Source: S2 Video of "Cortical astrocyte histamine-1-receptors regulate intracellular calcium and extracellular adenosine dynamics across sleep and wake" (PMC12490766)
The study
The authors use calcium imaging in mouse visual cortex slices, and recordings in living mice, to test what histamine signalling through the histamine-1-receptor does in astrocytes across sleep and wake.

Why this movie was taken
It is one example from a dose series (0.5, 5 or 100 µM histamine, HA); this is the highest dose. Acute visual cortex (V1) slice from a mouse at least 4 weeks old, two-photon imaged in a single plane. Astrocytes express the calcium sensor GCaMP6f from a virus (brighter when calcium rises); the signal is shown in grey. According to the caption, calcium events detected by AQuA software are overlaid. 1 µM TTX is in the bath throughout to block neuronal action potentials. HA is added to the recirculating bath after a baseline; "HA" at top left marks its entry. Clock at top right in min:s, 00:01 to 06:00. Acquired at 1.42 Hz; the caption gives a display rate of 0.47 Hz. Scale bar 20 µm.

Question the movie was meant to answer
Does astrocyte calcium activity change after histamine is added, and if so when, where and in what pattern?

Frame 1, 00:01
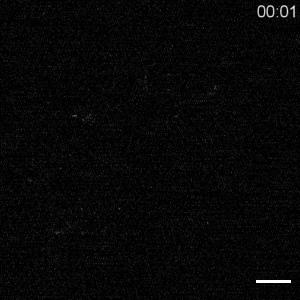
Astrocytes in this visual cortex slice are at rest, before histamine: there is no HA label, and GCaMP6f is barely above background, with only a few faint specks and small clusters that could be somata or thick branches. GCaMP6f is dim at low calcium, so a dark field means quiet cytosol rather than absent cells, though weak expression or display scaling could also contribute. No whole cell can be traced and no detected event is evident.

Each cortical astrocyte has a soma, several branches and a dense mesh of fine processes around synapses and vessels. The field, about 170 µm across, should hold several neighbouring territories. In other work, astrocytes show small spontaneous calcium events, mostly in processes, and larger surges when neuromodulators arrive. Histamine, released in the brain by wake-active hypothalamic neurons, can act on the Gq-coupled H1 receptor; phospholipase C then makes IP3, which opens IP3 receptors (largely type 2 in astrocytes) and releases calcium from the ER.

The experiment asks whether 100 µM histamine engages this pathway here. TTX blocks neuronal spiking, so a response would not need action potentials, though spike-independent transmitter release or other cells could still contribute. One frame cannot give the baseline event rate.

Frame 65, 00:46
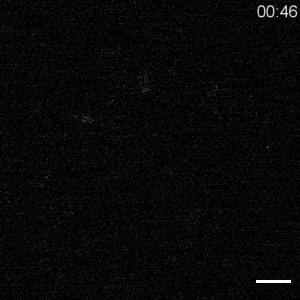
The astrocytes stay quiet through these 45 s of baseline: no HA label has appeared, no calcium surge spreads through a cell or between neighbours, and no detected event is marked. The same three faint patches keep returning at fixed places, which strengthens the reading that they are real structures. At roughly 10 µm they fit somata or thick proximal branches, where a larger volume of cytosol in the focal plane would make resting GCaMP6f easier to see. Autofluorescent granules could contribute to the most compact spots.

Quiet is not silent, though. From about 00:20 to 00:24 a spot about 4 µm across, roughly 20 µm from the upper central patch, rises well above its surroundings and fades. That patch itself then brightens to about twice its early level around 00:37–00:41 and eases by 00:46. Both last a few seconds at one site, as expected for small spontaneous calcium rises, perhaps from brief IP3-receptor release, although neither is scored as an event. Either way, they precede histamine. Weaker events in fine processes could be lost in this noise.

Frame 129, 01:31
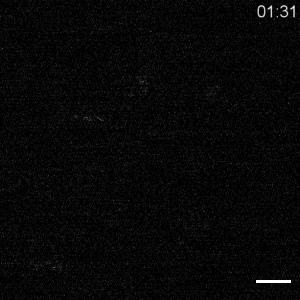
The astrocytes remain near rest through 01:31, with no HA label yet, no marked event and no calcium surge filling a cell or passing to its neighbours. The three faint patches, probably somata or thick branches, stay in place and flicker without a lasting trend. The upper central patch fades and returns, so its earlier slight brightening is best read as fluctuation.

The one candidate for a change is a dim patch of GCaMP6f signal near the lower left edge, faint at 01:23 and somewhat broader at 01:31. Its return at the same site makes pure noise less likely. It could be a weak spontaneous calcium rise in one astrocyte's branches, perhaps from a small IP3-receptor release, or a slight focus shift bringing a process into the plane. It is too close to background to count as an event, and it precedes the HA label, so histamine is not needed to explain it.

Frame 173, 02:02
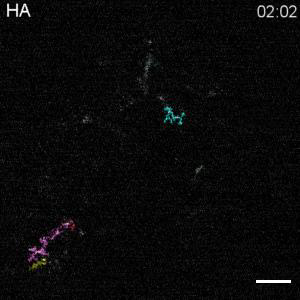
The astrocytes show that they can release calcium unaided, and then leave rest as histamine arrives. From 01:53 to 01:56 AQuA marks an event about 10 µm across in processes beside the upper central patch; it is gone before the HA label appears at 01:57. With no agonist yet and TTX present, this is a spontaneous event, so the baseline is sparse rather than empty.

The first events after the label start near 02:00 in two places about 100 µm apart: a branch-like lower left path about 35 µm long, and a branched event of roughly 12 µm just beyond the spontaneous site. By 02:02 a separately scored event joins the lower left path at its outer end, the upper central patch extends into a faint strand about 30 µm long, and a lower right process begins to brighten. The overlay exaggerates brightness, so amplitudes cannot be compared.

Near-simultaneous onset at distant sites fits a bath-delivered agonist better than one wave passing between cells. Probably H1 receptors are raising IP3, and calcium release starts where local ER release crosses threshold first. The spontaneous event makes chance a fair explanation for any one site, but less so for several starting within 2 s. A disturbance from drug addition is not excluded.

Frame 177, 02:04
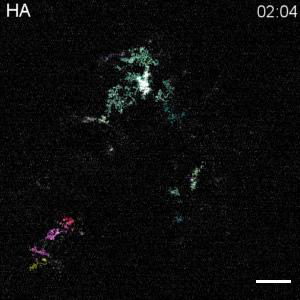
One upper astrocyte moves from local calcium release to a surge across much of its territory in about 3 s. GCaMP6f rises first along the strand, about 1 s ahead of everything else in the cell. The probable soma, a core about 8 by 15 µm, and the mesh of fine processes beside it then rise together, reaching half of their plateau within one frame of each other at about 02:03. The tuft at the strand's upper end follows about half a second later, and the processes on the opposite flank about a second later. By 02:04 activity covers roughly 45 µm, about one mouse astrocyte's territory, and reaches a lateral process.

A branch leads, and soma and nearby mesh join almost at once, so the rise did not simply spread outward from the soma, nor did the whole mesh precede it. Histamine probably raises IP3 throughout the cell, and calcium then promotes further release from IP3 receptors, recruiting sites between early foci.

The small early event beside this astrocyte fades as the surge grows, and the lower left activity falls first at its outer end while its middle and inner parts hold, so local release recovers on its own schedule. New activity in a lower right process and small spots nearby shows that recruitment is continuing outside the main cluster, without a single visible wavefront.

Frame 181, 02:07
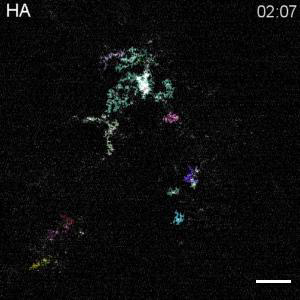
The upper astrocyte holds its surge while calcium release keeps moving into peripheral processes. Its probable soma and surrounding mesh stay bright for about 3 s, although the upper strand is thinning by 02:07. Slow GCaMP6f decay could prolong this plateau, but continuing recruitment argues that release is still under way, probably because histamine keeps IP3 raised.

A descending branch about 20 µm long shows how recruitment proceeds. At 02:04 only the lateral process above it and a spot near its far end are active; the stretch between brightens by 02:05 and is continuous by 02:06. Separate sites therefore join, as expected if calcium sensitizes IP3 receptors between them, rather than one front travelling outward. Whether this branch belongs to the same cell is unclear.

Below the right-hand mesh, a faint event fades and a compact one rises at nearly the same place within about 2 s. Lower right foci strengthen while most lower left activity decays, probably through SERCA reuptake and extrusion, so recovery remains local.

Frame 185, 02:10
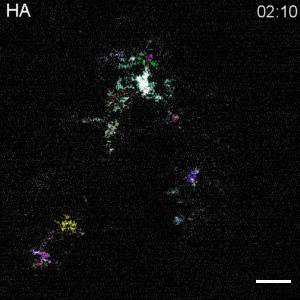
The upper astrocyte's surge is now contracting from its periphery toward its core. Between 02:07 and 02:10 the surrounding mesh thins into patches, most clearly after 02:09, while the probable soma stays bright, as does the strand just above it. Fine processes have much membrane for little cytosol, so pumps probably clear their calcium sooner; the core holds more calcium and perhaps more ER. Weak mesh signal also drops below detection first, which would sharpen this contrast. The descending branch breaks up toward its far end, and the compact event below the right-hand mesh fades with most lower right foci.

Lower left processes become active again. Signal there is weak at 02:08, then two separate sites brighten by 02:09 and strengthen to 02:10, with only faint activity between them. Renewed release where earlier events faded fits persistent IP3 with local receptor recovery and ER refilling. Small new events also appear beside the upper tuft, although these could partly be AQuA splitting continuing activity.

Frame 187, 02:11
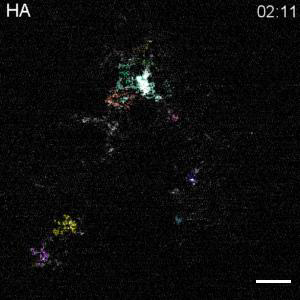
The upper astrocyte is not simply recovering: its mesh is being re-recruited beside a core that is still bright. Over about 1.4 s, one set of processes flanking the probable soma gains activity, filling a gap of roughly 15 µm between two older patches, while an event just below it strengthens and widens to nearly 20 µm. This tempers my earlier picture of contraction toward the core, which holds for the opposite side of the cell and the upper tuft, where signal keeps fading. Some of the change may be AQuA rescoring continuing activity, but the filled gap suggests fresh release, probably from IP3 receptors recovering at different times while IP3 stays high.

Elsewhere, clearance dominates: the descending branch dims to scattered remnants and the lower right foci weaken. The two lower left sites diverge, the inner one extending a few micrometres toward its partner while the outer one thins, so neighbouring sites probably follow their own release and reuptake cycles.

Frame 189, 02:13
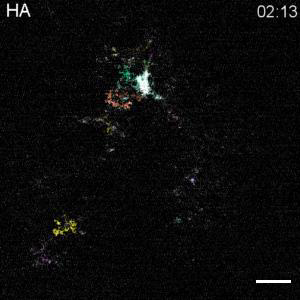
The upper astrocyte's re-recruited mesh proves short-lived, while its core and the event just below it stay active. Between 02:11 and 02:13 the flanking processes thin from a broad block to one compact patch. The probable soma stays bright but loses some of its fringe, and the short process at its base is still active. The event below holds its roughly 15–20 µm extent and brightens along its outer rim, so release there is probably still outpacing reuptake while nearby processes clear.

The lower left pair now separates clearly: the outer site drops to a remnant within about 1.4 s while the inner one barely changes. A shared fall in histamine or IP3 would not easily explain that, so local ER release and SERCA clearance probably set each duration. The compact event below the right-hand mesh also collapses, mostly after 02:12.

AQuA newly marks the bend of the descending branch, but GCaMP6f signal was already there, so this is weak evidence for fresh release.

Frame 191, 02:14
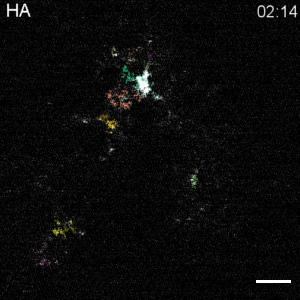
The upper astrocyte keeps its core high while calcium release around it continues to shift between small sites. In this cell the probable soma barely changes, the flanking patch narrows and the event below becomes patchier. The inner lower left site, which had outlasted its partner, now weakens too, several seconds after its reactivation, whereas the outer site only flickers near background. Local reuptake, probably by SERCA, is therefore catching up at both ends of this pair, on different schedules.

One lower right focus gains a new AQuA event, about 9 µm long, where a smaller one was fading. That could be renewed release or the software splitting continuing activity. The fainter focus below it has dropped out.

At the bend of the descending branch, AQuA's mark brightens and widens to about 12 µm in under a second, but the GCaMP6f signal beneath it hardly changes from 02:12 to 02:14. The mark's growth therefore adds little evidence for fresh release, and persistence of calcium already there is as likely. Fine processes thus change site by site around a sustained core, which fits local IP3-receptor and pump states better than a cell-wide change in IP3.

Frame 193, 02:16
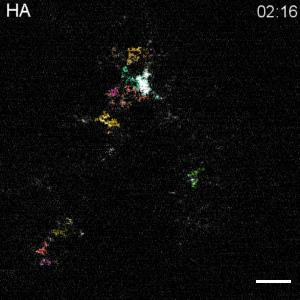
Calcium release restarts in several fine-process sites at once, while the upper astrocyte's probable soma stays high. The upper tuft, which had been fading since about 02:10, brightens by 02:15 and again by 02:16 into a patch roughly 10 µm long. In the lower left, the outer site recovers beside its old remnant over the same two steps, while its inner partner keeps dimming. The flicker I noted there at 02:14 may therefore have been the start of this event. Silent gaps of only a few seconds fit IP3 receptors recovering locally while histamine probably keeps IP3 raised.

The descending branch's bend fills in toward its outer side, and the lower right focus lengthens to about 14 µm, so both are still recruiting membrane nearby. Below the soma, the event breaks into patches. AQuA scores a new event at its outer end, but GCaMP6f signal was already there, so continued release is as likely as a restart.

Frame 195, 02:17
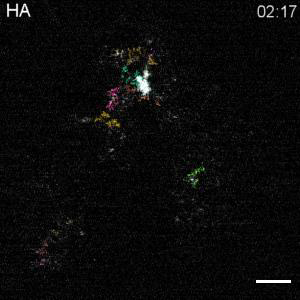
Calcium release is shifting between neighbouring fine processes while the upper astrocyte's core stays high. The small event that AQuA had just scored at the outer end of the activity below the soma grows from about 7 to 13 µm, reaching toward the descending branch's bend without joining it. Part of this may be reassigned signal, but the lower half clearly brightens, so I now favour fresh release there over simple persistence. Meanwhile, the patches between this site and the soma fade, so nearby processes are probably in opposite phases of IP3-receptor release and recovery.

The probable soma loses its fringe, including most of the short process at its base, and the strand above is now nearly separate from it. The upper tuft dims as a small event appears beside it. The lower left outer site has dropped to about half its peak some 2 s after reactivating, mostly in the last step, so reuptake is already overtaking release there. The lower right focus persists.

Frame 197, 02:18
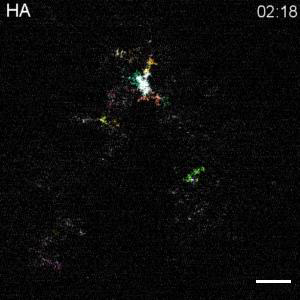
The upper astrocyte re-engages the processes next to its core while its outer mesh clears. Over about 1.4 s, the small event beside the upper tuft brightens, then joins the strand above the probable soma, making a continuous path about 12 µm long. At the core's base, two separate pieces brighten and nearly join, and faint new activity appears beyond them. So the loss of basal fringe I described at 02:17 was brief. IP3-receptor recovery in these branches could explain it; calcium diffusing from the still-high core may help, but the tuft-side event brightened before its link filled in.

On the opposite flank, signal retreats to a patch against the soma. The event at the outer end of the activity below falls sharply, so its growth lasted only a second or two before clearance won. The descending branch's bend also shrinks; AQuA's new event on its lateral half may just split continuing signal. The lower right focus persists, and the lower left stays near background.

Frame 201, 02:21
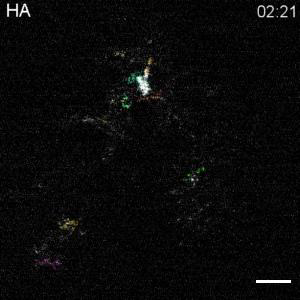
Calcium release moves to new process sites as several older ones clear, while the upper astrocyte's core stays high. Below the soma, the old event breaks up and a neighbouring focus appears by 02:19, holding about 6 by 8 µm through 02:21. At the core's base, the two pieces join fully, and the faint activity beyond them flares by 02:20 but is gone at 02:21, a rise and clearance within about 3 s.

The lower left pair reactivates at about 02:20. The inner site climbs steeply over two frames, while the outer one, never fully unmarked, gains only slowly, so no order can be read between them. They also rose together near 02:09 but fell separately, so they probably share a drive, such as histamine-raised IP3, with locally set amplitudes and durations.

Meanwhile the descending branch's bend falls almost to background, the tuft-side strand thins and the lower right focus weakens. Because other sites brighten simultaneously, a frame-wide dimming or focus shift is unlikely; SERCA reuptake with local IP3-receptor inactivation fits better.

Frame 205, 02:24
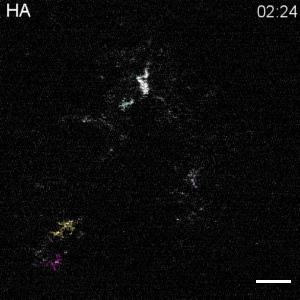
The upper astrocyte is pruning its calcium signal back to a core and one attached process, while release in the lower left processes keeps building. The base event falls sharply by 02:22, leaving a thin, faint process beside the soma, and the flanking patch and outer tuft-side strand clear by 02:24. The probable soma and the strand just above it stay bright, about 20 s into the surge, so release there is probably still offsetting SERCA reuptake.

Just below the soma, the focus that appeared at 02:19 dims to 02:23, then brightens again as a branch-like event about 8 µm long, angled toward the soma without reaching it. Local re-release explains this better than overflow from the core.

In the lower left, the inner site extends several micrometres toward its partner, to about 15 µm. The outer site brightens around 02:22–02:23 and then retracts to its inner end, so the two again end on separate schedules. The lower right focus fades by 02:23, and its faint return at 02:24 is too weak to call.

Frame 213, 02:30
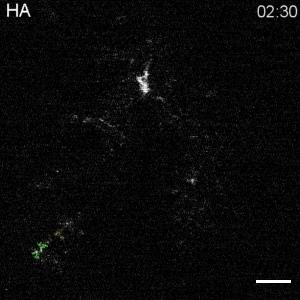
Calcium release in the lower left processes moves into the stretch between the two paired sites. Faint GCaMP6f signal there at 02:24 becomes an event by 02:25–02:26, dips, then peaks around 02:29 at about 12 µm. The outer site has cleared by 02:26, while the inner one fades from 02:27, lasting longest at the end nearest the new event. As both neighbours were active first, this is probably delayed local recruitment, with calcium or IP3 perhaps diffusing in, rather than one travelling wave.

The upper astrocyte's core stays bright about 26 s into its surge, although the focus below it clears by 02:26. A flanking process fires from 02:26 to 02:28 and is gone by 02:29; a fainter event below the opposite flank lasts about a second. IP3 receptors near the core can evidently still reopen.

The lower right return I called too weak at 02:24 was real: it strengthens through 02:26–02:28, then shrinks to a spot. By 02:30 fewer sites are active, but this could be a lull.

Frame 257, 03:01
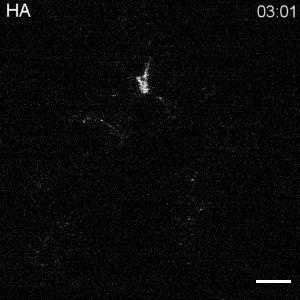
The astrocytes wind down from repeated calcium release to near quiet within about 45 s of the first response, so the thinning at 02:30 was the start of a decline. Marked events become sparse and brief: the inner lower left site, the stretch beside it and a right-hand focus at 02:35, the upper strand from about 02:36 to 02:42, then a small basal event at 02:45. A short flanking process brightens beside the soma at 02:45 and is gone by 02:50. No event is marked from 02:46 to 03:01.

As histamine recirculates, washout is an unlikely cause. H1 receptor desensitization, falling IP3, IP3-receptor inactivation or partial ER depletion could each contribute.

The core stays bright but unmarked, dimming only slightly over 30 s. It remains more than ten times brighter than before histamine while the faint patch to its right is unchanged, so this is a calcium plateau rather than resting GCaMP6f or a focus shift. AQuA scores changes, so a steady plateau can go unmarked. In olfactory bulb astrocytes given norepinephrine, a fast store-release peak is likewise followed by a plateau that needs store-operated calcium entry (PMC8021869); the same may hold here, but nothing in this movie tests it.

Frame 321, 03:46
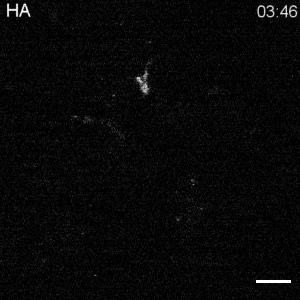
The upper astrocyte still releases calcium locally, but the response no longer reaches its outer mesh or the other sites. A small event appears above the strand at about 03:06–03:08. From 03:11 to 03:38 marked activity is then almost continuous but changes place: strand and soma together until about 03:17, the soma's lower half from 03:19, the flanking arm and soma with a small lateral extension around 03:25–03:32, and the strand with the arm until 03:38. None is marked afterward, to 03:46.

Different parts of the core thus take turns, with strand and soma overlapping at the start, so this is not a signal travelling steadily one way. Weaker IP3 drive could probably still trigger release in the core without recruiting the fine mesh.

The core brightens slightly with the burst near 03:15 and then loses about a third of its signal by 03:46, while the faint patch to its right does not change. Bleaching or field-wide defocus is therefore unlikely, and the persistent core brightness was mostly raised calcium that pumps are now clearing. The curved process below the cell stays faint and unmarked.

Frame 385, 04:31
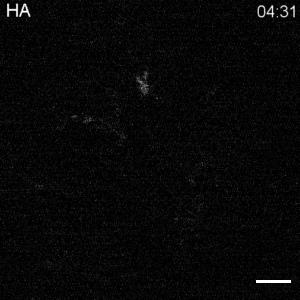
The upper astrocyte lets its calcium plateau decline, making only one calcium event in these 45 s although histamine should still be recirculating. From about 03:59 to 04:05 AQuA marks activity on the flanking arm beside the probable soma, a patch about 4 µm across, with fainter marking along the soma. No outer mesh or distant site joins it.

The core then dims, most steeply between 04:03 and 04:20, and levels off by 04:31 at a little over half its 03:46 brightness, while its strand shortens. That is still about five times its level before histamine, so the cell is nearer rest but has not reached it. The curved process below flickers but stays about as visible as before, and the faint patch to the right of the core is unchanged. General bleaching or field-wide defocus is therefore unlikely, which supports calcium being cleared by SERCA and plasma-membrane pumps. A small local focus shift remains possible.

Fading with the agonist present fits H1 desensitization or falling IP3, though ER depletion could contribute; the movie cannot separate them.

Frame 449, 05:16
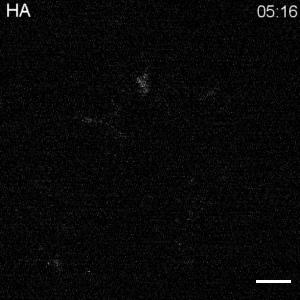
The astrocytes are mostly quiet from 04:31 to 05:16, but one lower left process releases calcium again. From about 05:03 to 05:05 AQuA marks an event about 9 µm long at the inner lower left site, where activity had cycled earlier; it rises sharply from background and clears within about 3 s. IP3 receptors and ER stores there can therefore still support release three minutes after the first response. Its brevity and isolation resemble the spontaneous event before histamine, so it may not need the agonist.

Continued agonist exposure is no longer sustaining the initial pattern of repeated release. H1 desensitization, reduced IP3 or partly depleted ER stores remain plausible, although full depletion is unlikely at a site that just fired.

The upper astrocyte's core falls by about a quarter, mostly between 04:48 and 05:00, and then holds to 05:16 at about four times its level before histamine. The curved process below it does not change, so bleaching is a poor explanation and slow calcium clearance fits better.

Near the outer lower left site, a small patch brightens slowly from about 05:00 and is clearer by 05:10. It is unmarked; weak calcium release or a process entering focus could explain it.

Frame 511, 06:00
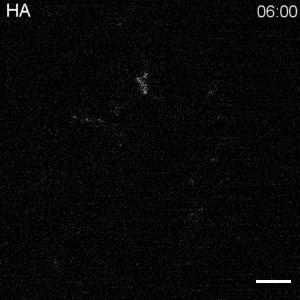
The astrocytes end the recording with no marked calcium event or regional surge from 05:16 to 06:00. The upper astrocyte's core stays visible, its upper end forking into two short arms that match the strand and flanking arm active earlier. Its brightness no longer falls, edging up slightly after about 05:28, and it ends at roughly four to five times its level before histamine. The faint patch to its right is unchanged from baseline, so display, bleaching or general focus drift does not explain this; the core is probably holding a low calcium plateau rather than resting. The curved process below also stays brighter than before histamine. The small lower left patch fades gradually and is almost gone by 06:00; it is never marked, so a weak, slow calcium rise and a focus change remain equally possible.

Overall, calcium activity rose about 3 s after the HA label, mainly in scattered processes plus one large surge, cycled locally for about 45 s, then faded to isolated events with histamine presumably still present, leaving one core raised. That fits Gq-coupled H1 signalling that adapts, but without an H1 blocker or vehicle control, this movie alone cannot identify the receptor or why the response ended.

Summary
Cortical astrocytes can turn extracellular histamine into calcium release: Gq-coupled H1 receptors raise IP3, IP3 receptors open on the ER, and pumps then clear the cytosol. The movie shows only the calcium step, through GCaMP6f. For nearly two minutes the astrocytes were almost quiet, with one marked spontaneous event at 01:53–01:56. The HA label appeared at 01:57, and by about 02:00 processes 100 µm apart were active. By 02:04 one upper astrocyte surged across about 45 µm: its strand led by about 1 s, then soma and nearby mesh rose together. Until about 02:30 fine processes switched on and off over seconds around a bright core, probably through local IP3-receptor inactivation and recovery plus SERCA reuptake. Events became sparse by 02:35–02:45. Later ones were mostly in the upper core and strand until 04:05, plus one lower left event at 05:03. By 06:00 no events were marked, presumably with histamine still in the bath, but the upper core remained several times brighter than before. Desensitization, falling IP3 or ER depletion could explain the decline.

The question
Yes: astrocyte calcium activity rises about 3 s after the HA label. One small event was marked in the whole baseline, whereas several sites were active by 02:02 and much of one astrocyte by 02:04–02:07. Activity consists of one large surge plus asynchronous events in scattered processes, without a single wave crossing the field. It fragments by 02:16, is sparse by 02:35, and leaves a fading core plateau. The movie answers when, where and in what pattern clearly for this field. It answers cause only partly: one slice, one dose, no vehicle or H1 block. Two companion movies help. What appears to be this same field at 0.5 µM shows only small, scattered events and no surge, which argues against solution change alone. At 50 µM, most wild-type astrocytes brighten strongly, while the two H1R-deleted cells I could measure barely change, which supports H1 receptors. TTX makes neuronal spiking an unlikely requirement, but indirect signalling remains possible.

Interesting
1. The upper astrocyte's strand rose about 1 s before its soma, and soma and nearby mesh then rose within one frame. A thick branch may reach release threshold first. Hippocampal astrocytes in awake mice often pass calcium from distal processes to the soma over seconds (PMC11089000); this bath response looks more synchronous. Moderately sure, since one plane could hide earlier activity. Test with fast volumetric imaging and local histamine uncaging, comparing IP3R2-knockout astrocytes.

2. The two lower left sites rose nearly together around 02:09 and 02:20 but fell separately, and the stretch between them fired later. They may share an IP3 drive while local stores and pumps set duration. Low to moderate confidence, with few repeats. Test by co-imaging IP3 and ER calcium sensors, and by partly inhibiting SERCA.

3. The upper core outlasted its mesh and ends about four to five times brighter than before histamine, while a neighbouring faint patch is unchanged. Its calcium probably stays raised while the fine processes adapt, perhaps through store-operated entry, which sustains the norepinephrine plateau in olfactory bulb astrocytes (PMC8021869). In neocortical astrocytes, high noradrenaline likewise leaves calcium raised while responses stop (PMC4468378). Moderate confidence in the plateau, low in its cause. Test with a calcium-insensitive reference fluorophore, Orai blockers, and washout with a second histamine pulse.

